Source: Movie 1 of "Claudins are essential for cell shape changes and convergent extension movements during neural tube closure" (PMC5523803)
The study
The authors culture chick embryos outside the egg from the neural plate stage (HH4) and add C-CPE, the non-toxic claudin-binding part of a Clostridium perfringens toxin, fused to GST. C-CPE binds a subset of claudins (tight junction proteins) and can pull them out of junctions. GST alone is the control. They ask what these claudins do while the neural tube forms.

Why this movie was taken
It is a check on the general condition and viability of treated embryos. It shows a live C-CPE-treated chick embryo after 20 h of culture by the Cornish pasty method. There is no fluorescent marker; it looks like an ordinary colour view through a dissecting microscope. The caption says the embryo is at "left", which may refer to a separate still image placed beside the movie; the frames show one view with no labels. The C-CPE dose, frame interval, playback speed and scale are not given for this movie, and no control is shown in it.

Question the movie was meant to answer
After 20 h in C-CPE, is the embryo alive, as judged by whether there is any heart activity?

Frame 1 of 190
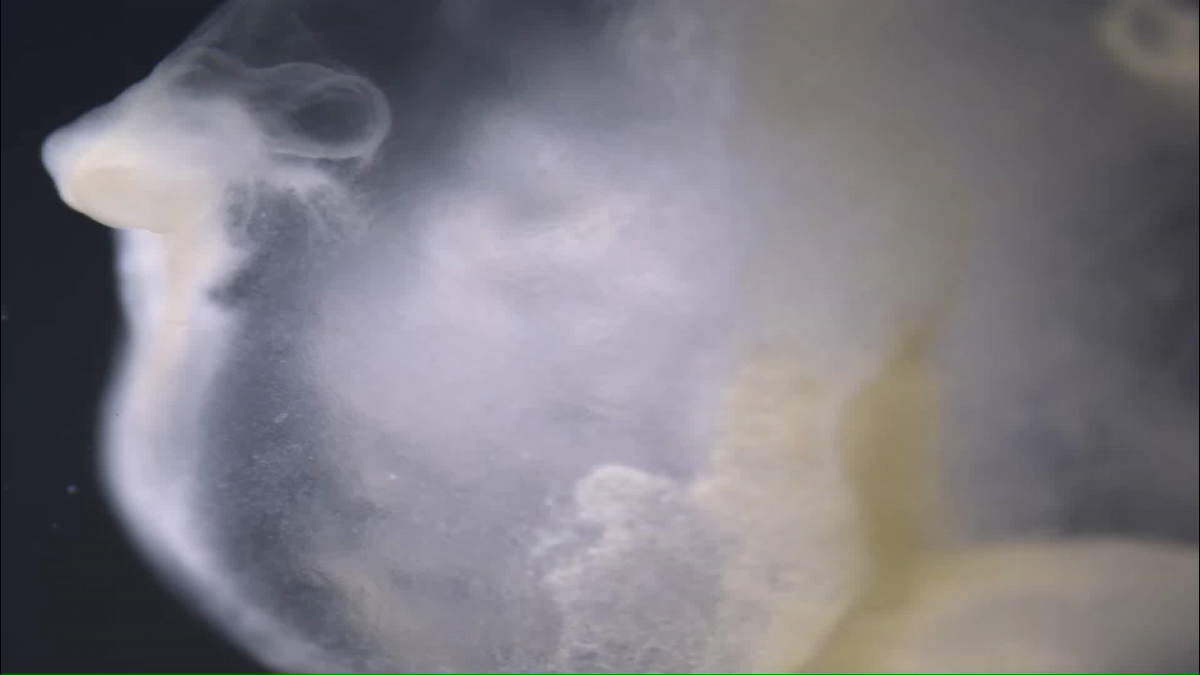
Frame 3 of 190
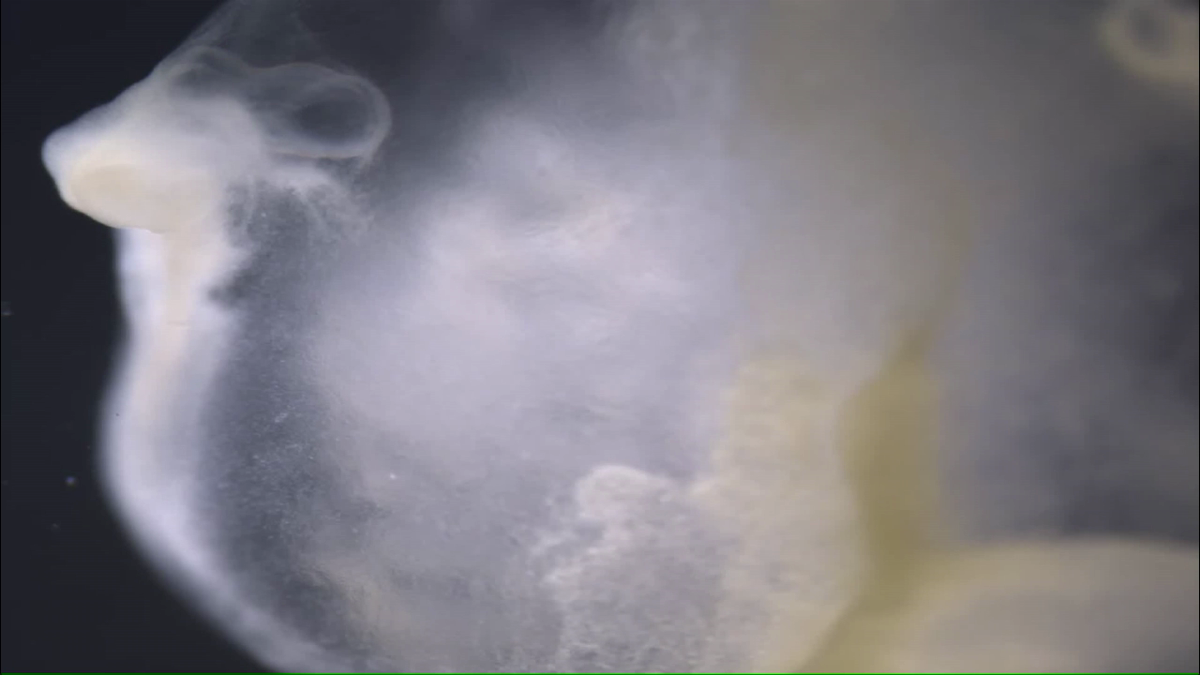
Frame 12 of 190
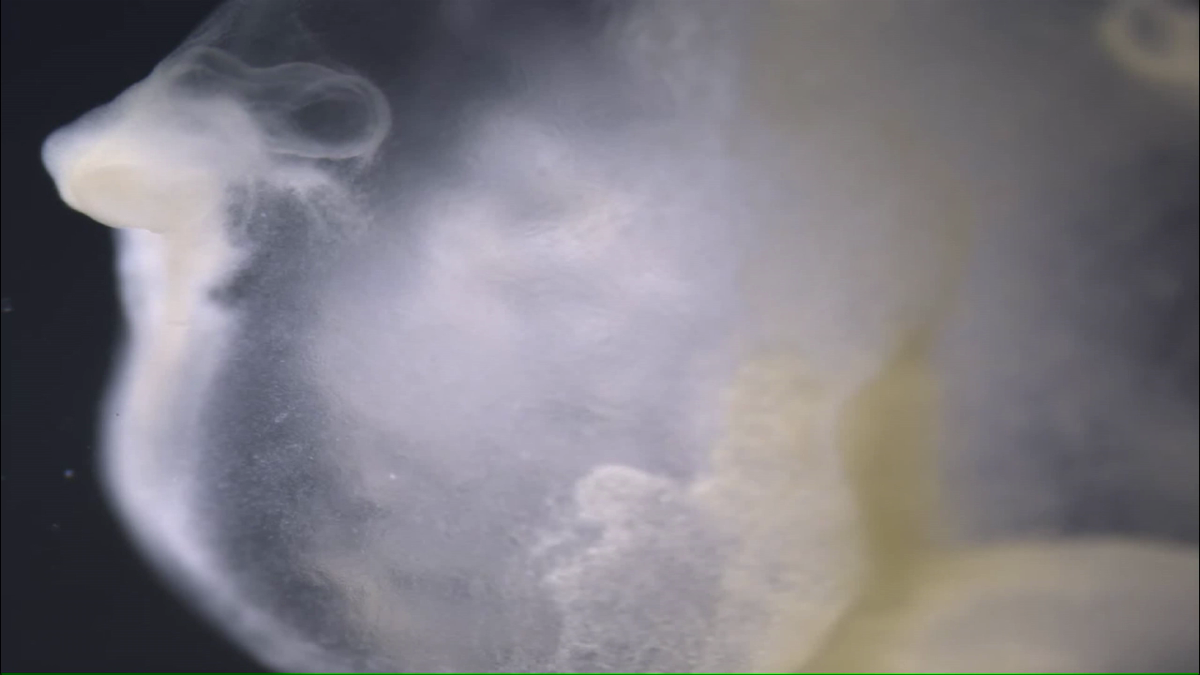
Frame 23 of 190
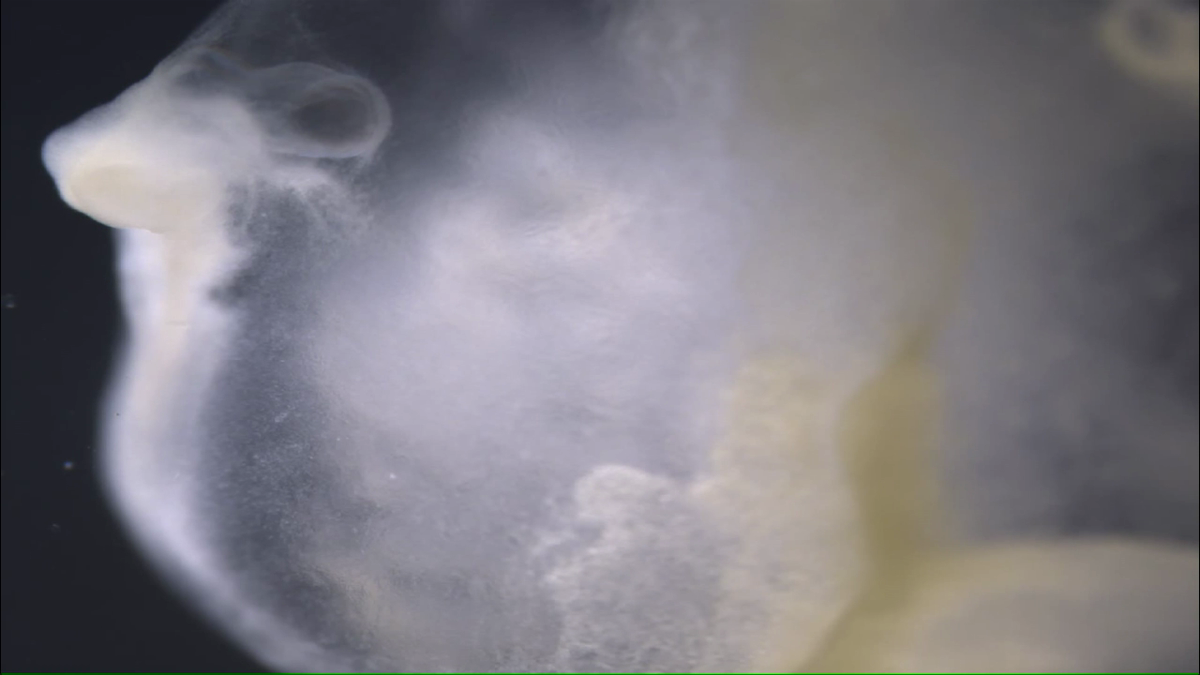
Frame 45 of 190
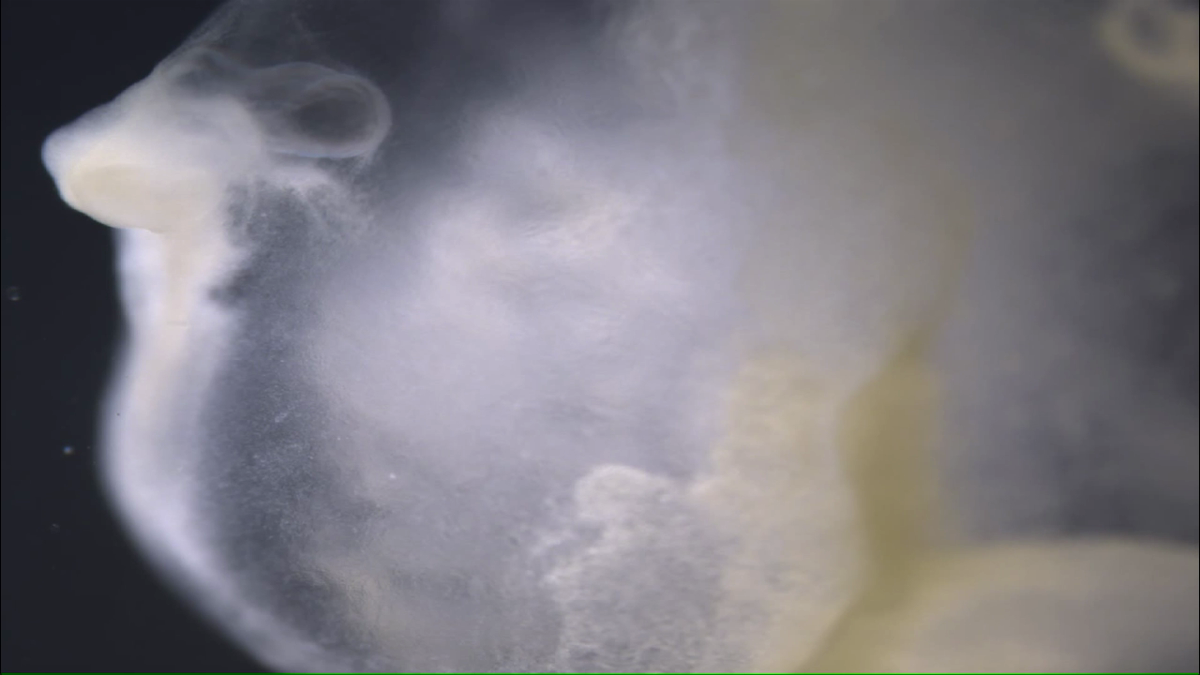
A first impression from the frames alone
The head tissue looks like a broad, possibly open or everted neural plate in an embryo with a beating heart. Seen: a dense, smooth-edged oval covers the head and ends abruptly above a much narrower trunk stripe, and no clear closed brain-vesicle outline is recognisable. Known: at a stage with a beating heart the cranial neural folds have normally met or are meeting. Inference: the oval could be cranial neural tissue that stayed broad and splayed, so heart development would have progressed while neural closure lagged. A dense head seen obliquely, a bent head or a fold of ectoderm could look the same. The notes left closure open and did not consider the abrupt overhang.

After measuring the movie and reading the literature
Open-looking head in an embryo with beating heart
One claudin-blocked chick embryo has a broad, overhanging slab of head tissue that may well be unclosed brain beside a beating heart, a combination the paper already reports for these embryos.

The test that would decide this, a section or dorsal view of this same embryo beside a GST embryo at the same angle, does not exist in the movie or the paper. What follows concerns one embryo in one oblique view.

The embryo spent 20 hours in C-CPE, which strips some claudins from tight junctions. The first reader saw a cream oval overhanging a narrow trunk stripe and suggested a cranial neural plate that stayed broad while the heart went on developing.

The oval is really there. It is unsaturated and almost still. In 190 of 190 frames its warm-coloured tissue is at least 2.95 times as wide as the stripe below. That number depends on the colour threshold, and counting all bright tissue the step is only about twofold. Oval and stripe form one continuous patch, with the abrupt ledge on one side only; no vesicle outline, groove or fold edge is visible.

The heart is beating. Brightness in the translucent loop steps 18 times, mostly up and down in turn, against once in the trunk; the oval shows seven much smaller steps. Wall displacement centres on the loop. Held frames forbid a rate.

Openness is inferred. For it, the outline resembles sibling embryos with broad open heads, a broad Sox2 plate and a curled Otx2 section. At 200 µg/ml about 74% of 190 embryos were open at the head by my reading of the graph. Control embryos seen from above show a clear brain outline. Against it, normal heads are also wider than the trunk, the sharp head and blurred trunk prove tilt, and the dose is unstated; at 100 µg/ml only about 13% were open at the head. I put an open cranial plate at 0.65, a broad but roofed head with a caudal opening at 0.22, a bent head at 0.09 and a ventral view at 0.04. Eversion, neural identity and claudin loss as the cause are untested in this embryo.

The biology is already in the source paper. It states that treated hearts were beating, of normal size and looped to the right, then immediately reports open neural tubes. Suppl. Fig. 2 shows an open tube and looped heart in one embryo. The paper links failure to close to lost convergent extension and apical constriction. Later claudin papers I opened describe related chick defects. Nothing is left as new except this embryo's undescribed head, so the finding is a reasonable reading of an expected phenotype.

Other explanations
1. Broad but roofed head with the opening further back ('caudal' class), seen obliquely; about 0.22. For: about 26% of embryos at 200 µg/ml and 40% at 100 µg/ml are caudal, their heads also look broad and opaque, and no fold edges are seen here. Against: the complete class dominates at the dose used for subsequent experiments.
2. Bent or raised head, with foreshortening making the ledge, and closure otherwise near normal; about 0.09 as the whole explanation. For: sharp head against blurred trunk; normal heads are wider than the trunk. Against: no vesicle outline, whereas YL and Cldn4-only controls show one clearly, though from above.
3. Ventral view, the ledge being the foregut floor at the anterior intestinal portal; about 0.04. For: the accompanying still is captioned ventral and shows such an arch. Against: the heart loop lies beside the head, not over the midline just above the ledge, and the warm tissue runs unbroken across the ledge into the stripe.
4. Saturation, drift or compression; excluded as the cause of the oval.

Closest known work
Nearest: PMC5523803 (the source, opened). Same treatment, same pairing of open head and beating looped heart. Nothing is left as new except that this particular embryo's head is not described.
PMC7372130 (opened at passages): claudin variant overexpression in chick gives cranial, spinal or combined open defects; different manipulation, and the passages read do not treat the heartbeat.
PMC13680966 (opened at passages): removing CLDN3 alone leaves cranial zippering rate unchanged and impairs fold fusion; a milder, different defect.
PMC3314624 (caffeine) and PMC8227060 (okadaic acid): search results only; other treatments giving neural tube defects in chick.

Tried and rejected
Measurements against or neutral: all-bright width gives only about a 2-fold step; no groove or fold edges found, a weak negative because the method was not tried on a known open plate at this angle; unequal focus proves tilt; the oval also shows 7 small brightness steps, so the beat signal is not strictly confined to the loop; the warm-colour ratio depends on threshold.
Failed methods: phase correlation of the heart window missed the beat (≤0.08 px), and the spectrum gave no clear peak, so no heart rate is claimed.
Not possible: scale in µm, comparison with a GST embryo at this angle, sections or markers of this embryo.

